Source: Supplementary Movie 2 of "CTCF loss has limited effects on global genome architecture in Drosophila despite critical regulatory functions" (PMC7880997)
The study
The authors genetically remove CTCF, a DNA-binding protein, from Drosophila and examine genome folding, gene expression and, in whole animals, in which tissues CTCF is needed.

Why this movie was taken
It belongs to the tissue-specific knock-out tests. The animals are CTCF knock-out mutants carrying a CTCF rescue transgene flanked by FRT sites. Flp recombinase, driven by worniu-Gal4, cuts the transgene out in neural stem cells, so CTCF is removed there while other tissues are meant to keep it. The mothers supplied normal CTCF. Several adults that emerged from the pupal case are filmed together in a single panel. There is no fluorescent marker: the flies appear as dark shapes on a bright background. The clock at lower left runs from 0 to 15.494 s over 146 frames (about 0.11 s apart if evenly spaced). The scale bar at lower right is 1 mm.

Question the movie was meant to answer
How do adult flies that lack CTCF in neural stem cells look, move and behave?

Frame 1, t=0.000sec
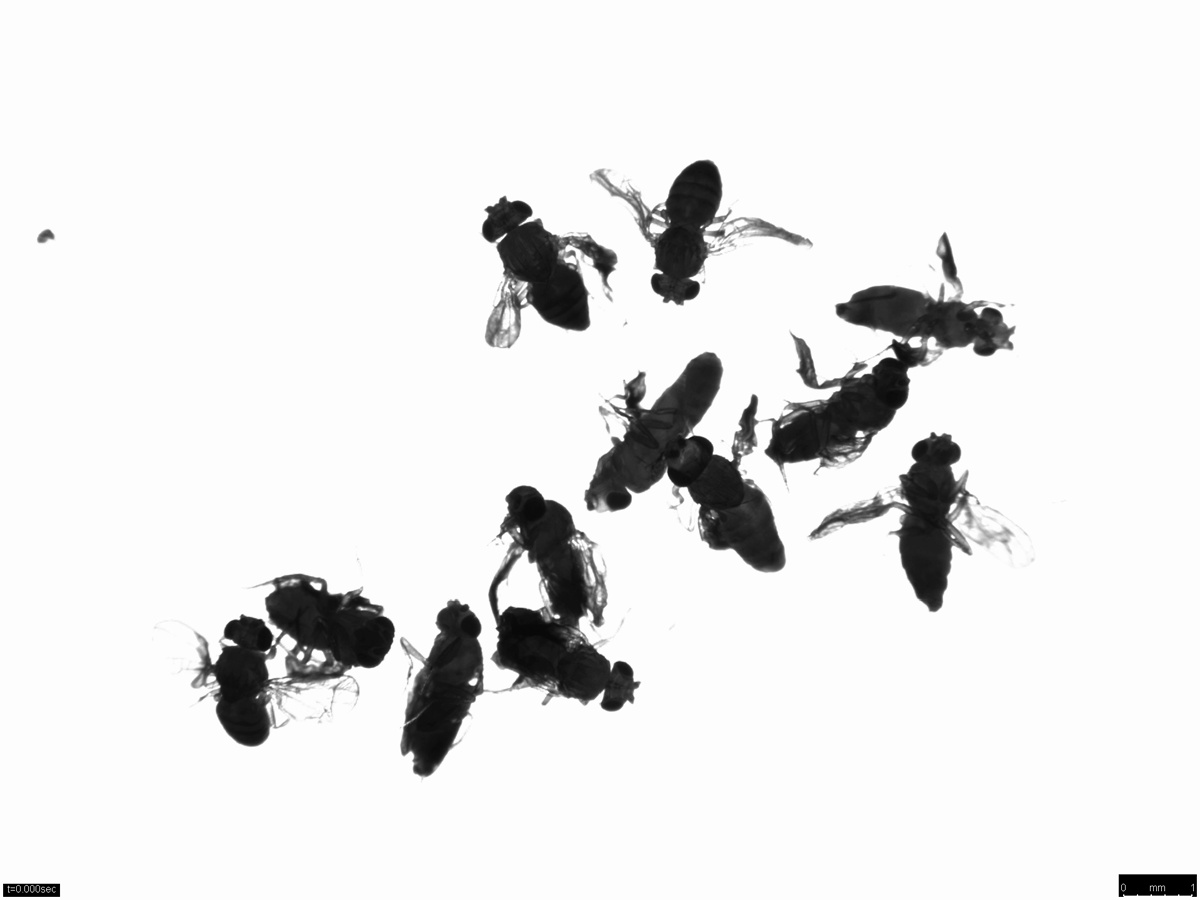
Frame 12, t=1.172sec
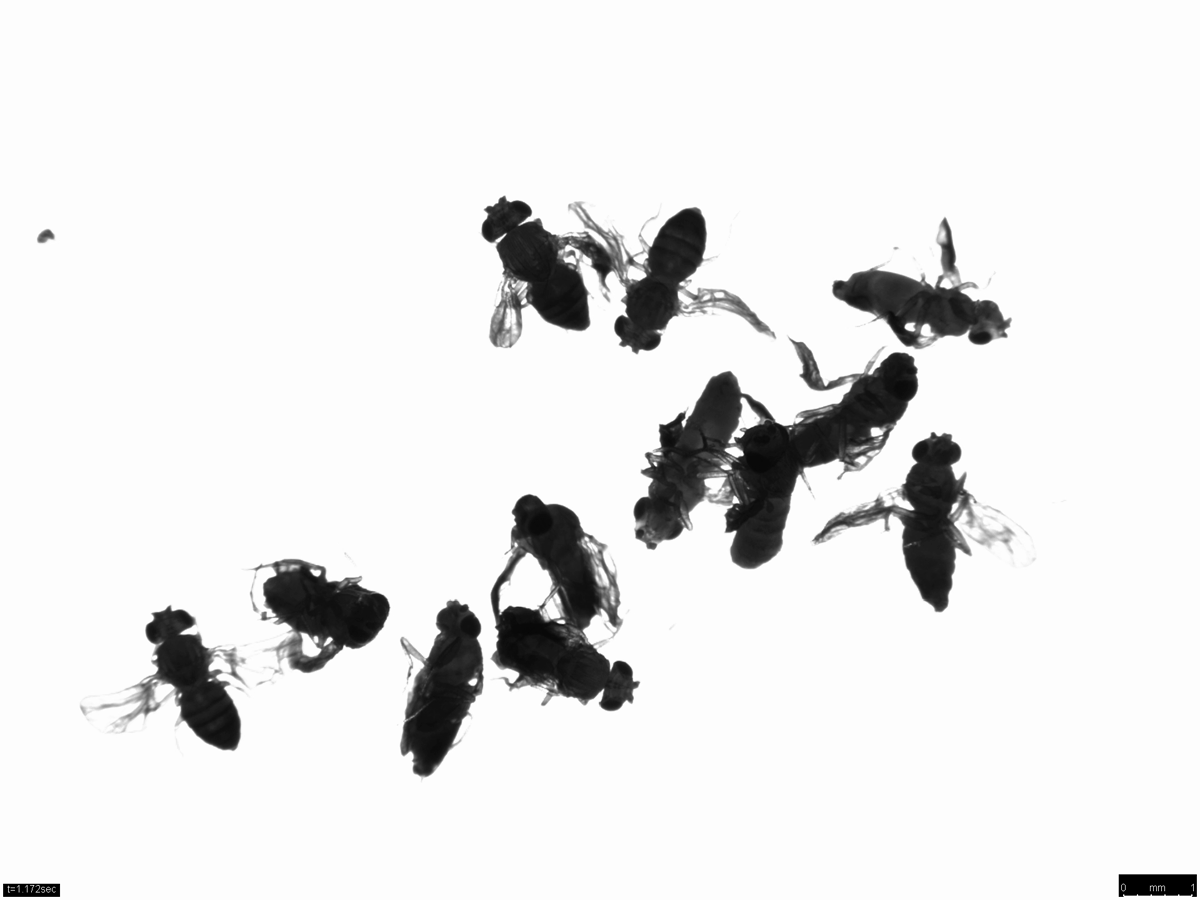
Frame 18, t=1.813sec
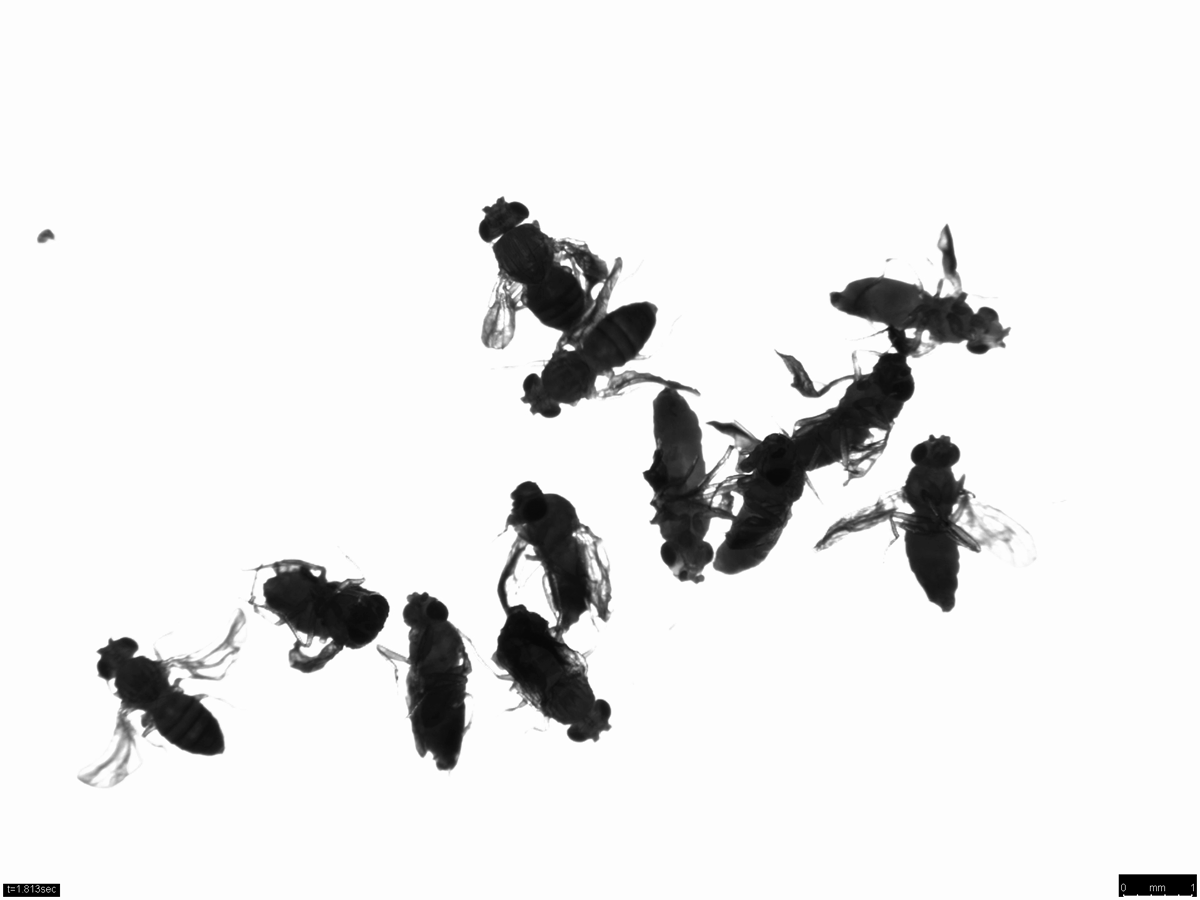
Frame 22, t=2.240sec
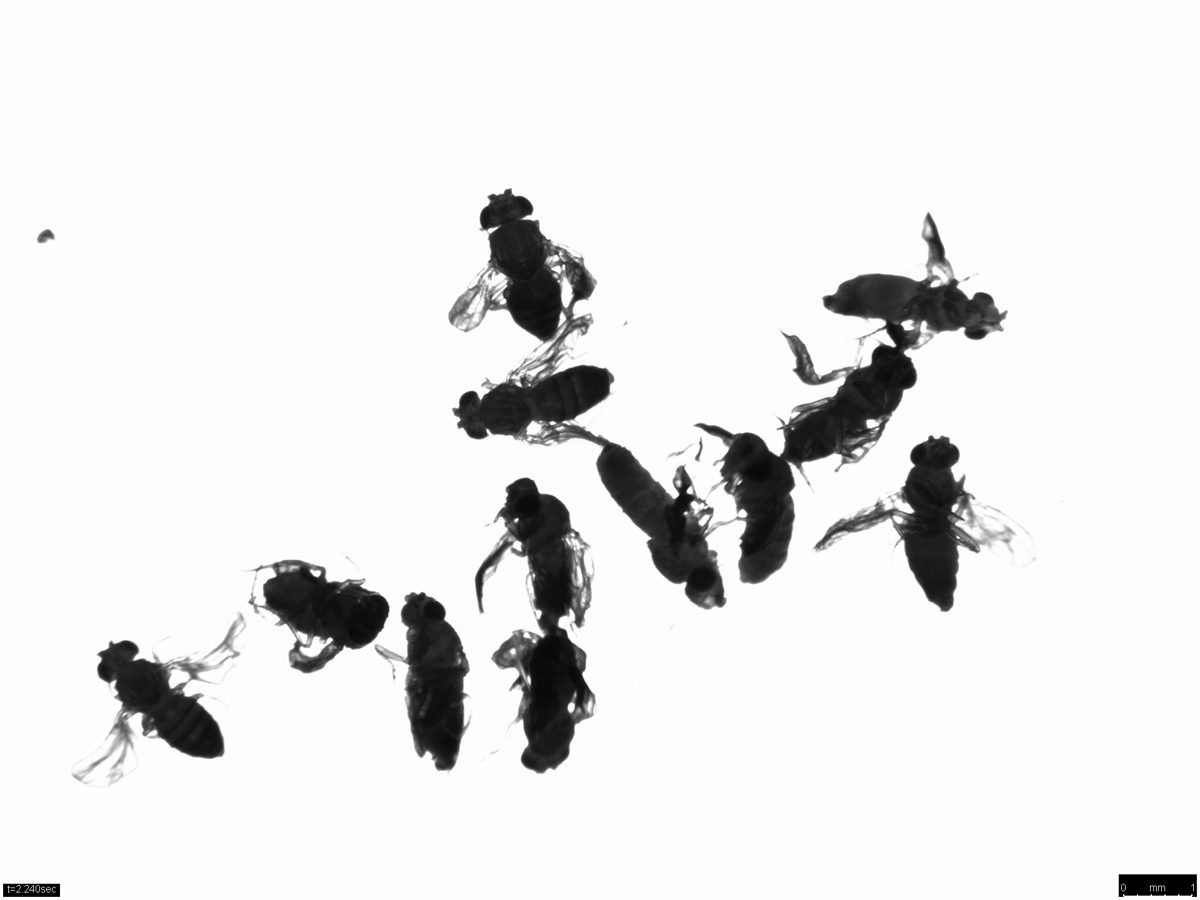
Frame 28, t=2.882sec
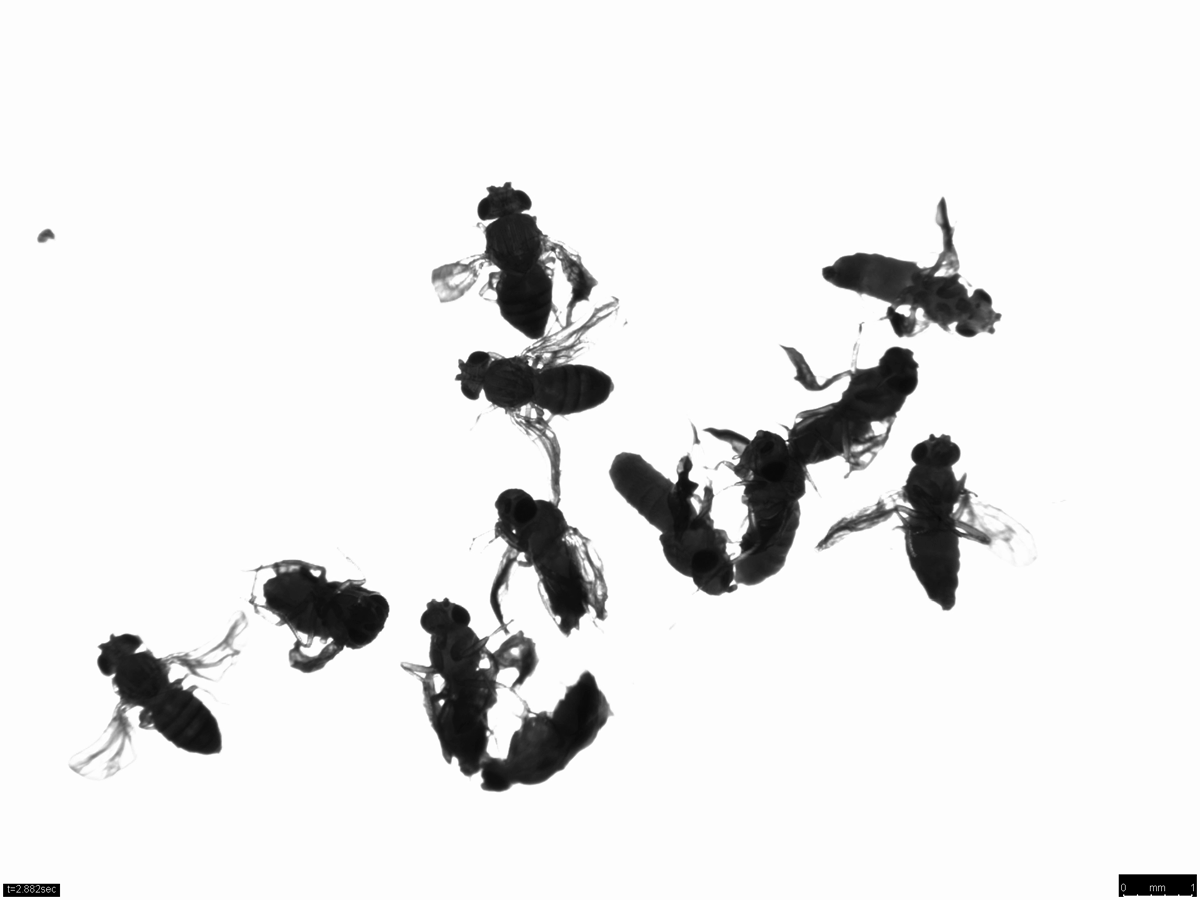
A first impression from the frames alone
Wing opening, abdomen shape and posture seem to vary together, as if the flies fall into severity or age classes. Seen: the flies that keep their backs up have at least part of a wing held out sideways, and three have compact, dark, banded abdomens. The fallen central fly, its partner and the fly farthest up on the right have long, paler, cylindrical abdomens and short, dark, stub-like wings. Other fallen flies are dark with crumpled wings and look intermediate. Established: a newly emerged fly has a long, pale abdomen and folded wings, and the bursicon-dependent programme then moves haemolymph into the wings and tans the cuticle. Inference: the same loss may block this programme and impair posture to a degree that varies between animals, for example with the timing of transgene excision in neuroblasts or the persistence of maternal CTCF. A mixture of ages after emergence, or view angle, could give the same grouping. With about twelve flies the pattern only generates a hypothesis.

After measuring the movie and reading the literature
Fly bodies vary; link to posture is unproven
Among twelve filmed flies lacking CTCF in neural stem cells, three have long pale abdomens with stubby wings and three are compact, dark and stay on their feet, but one of the four flies said to be upright lies on its back, one pale fly starts upright and rolls over, and twelve flies of unknown age are too few to show that these traits go together.

The decisive tests cannot be run on this movie: ages are unknown, the clip lasts 15.5 s, and no age-matched normal flies were filmed. On the counts available, the proposed link between body form and posture is not established (p=0.24 to 1.0).

The first reader saw opened wings, a compact dark abdomen and a back-up posture travelling together in flies lacking CTCF in neural stem cells. The variation in body form is real. Three of 12 flies have compact, banded abdomens (length/width 1.2-1.5, grey 20-29) and three have long, paler ones (2.0-2.6, grey 32-44); others fall between. Pose accounts for part: the central fly goes from 1.91 to 2.60, and its partner from 1.64 in dorsal view to 2.03 supine. In matched dorsal view the partner overlaps two compact flies in shape, though it is a little paler.

The posture classes need correction. Three, not four, of the named flies are back-up. The rightmost lies on its back in 20 of 20 sampled frames, legs over its thorax, with one flat clear wing. The long pale partner starts back-up and rolls over by about frames 9-11; a dark fly with crumpled wings also rolls. In the reader's favour, all three flies that stay back-up are compact and dark, and none of the three pale ones stays up. That is 3 of 9 against 0 of 3, p=0.51; adding four whole-animal knock-outs gives 4 of 11 against 0 of 5, p=0.24. Bands are also best seen from the back, which makes the grouping partly circular.

Rescue flies in Movie 3 stand and walk with dark, compact bodies although at least two in one frame have crumpled wings. Wing failure need not bring posture loss, but the genotype differs.

I favour mixed age after emergence, with poor motor control and variably failed wing opening (about 60%, inferred). Wild-type wings often open within about 30 minutes. Dark flies with crumpled wings mean age alone is not enough, so a maturation defect remains possible. Bursicon disruption gives a similar trait cluster, and graded wing opening is known. The nearest known result is the held-out wing of CTCF-null adults. Abd-B is misregulated in CTCF mutants and represses bursicon in some neurons, a lead only.

Fig. 1 and Supplementary Fig. 1 show survival and larval expression, and the passages read mention no wings, tanning or age. What is left as new is small: incompletely opened wings in this knock-out, cause unknown.

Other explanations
(1) Graded block of the bursicon-dependent programme with linked posture loss, about 20%. For: 3 of 3 stably back-up flies are compact and dark, 0 of 3 pale ones stay up, and Movie 1 leans the same way; bursicon/rickets disruption gives unexpanded wings, untanned cuticle and sometimes legs that cannot carry the body; graded wing opening is known. Against: supine D with a flat wing; pale F briefly back-up; dark supine flies in Movies 1 and 2; p=0.24-1.0. Bursicon was not measured.
(2) View angle, abdomen extension and sex alone, about 15%. For: E and F change ratio by 0.4-0.7 with pose; bands are best seen from the back. Against: F paler than A, B, C in the same dorsal view, one fly; sex not scored.
(3) Held-out wings mechanically prop flies back-up, about 5%. Against: D is supine with wings out.
Excision timing and residual maternal CTCF are untested under every rival.

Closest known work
Nearest: PMC4528719 (opened at passages): zygotic dCTCF-null adults have a mild, highly penetrant held-out wing phenotype; same gene and wing posture, but whole-animal, with no account of wing expansion, tanning or righting in what was read. PMC2942807 (opened): the trait cluster of unexpanded wings, untanned cuticle and weak legs, from bursicon/rickets disruption. PMC5500141 (opened): graded wing expansion after shep loss in peptidergic neurons, modified by insulator protein su(Hw). PMC6116963 (opened): CTCF-KO adults die shortly after hatching, Abd-B misregulated. PMC4582124 (opened): Abd-B represses bursicon in CCAP neurons. PMC6936260 (opened): Opa and bursicon. PMC10448111 (opened): wild-type timing. Left as new: only that incompletely opened wings, in pale and dark animals alike, are visible in neural-stem-cell CTCF knock-outs in this one clip.

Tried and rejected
Rejected: four-fly back-up class (D supine in 20 of 20 sampled frames); posture as a fixed trait of all flies (F and I roll); length/width as a clean class marker. Withdrawn: my earlier statement that the posture link fails; the counts neither show nor exclude it. Rejected as measures: wing area (B's box included body pixels); abdomen grey of H, I, J (overlying wings). Movie 1's scale bar (100 micrometres) would make flies about 0.2 mm, so only ratios were compared. PMC1857274 could not be opened. Age and sex not scored.

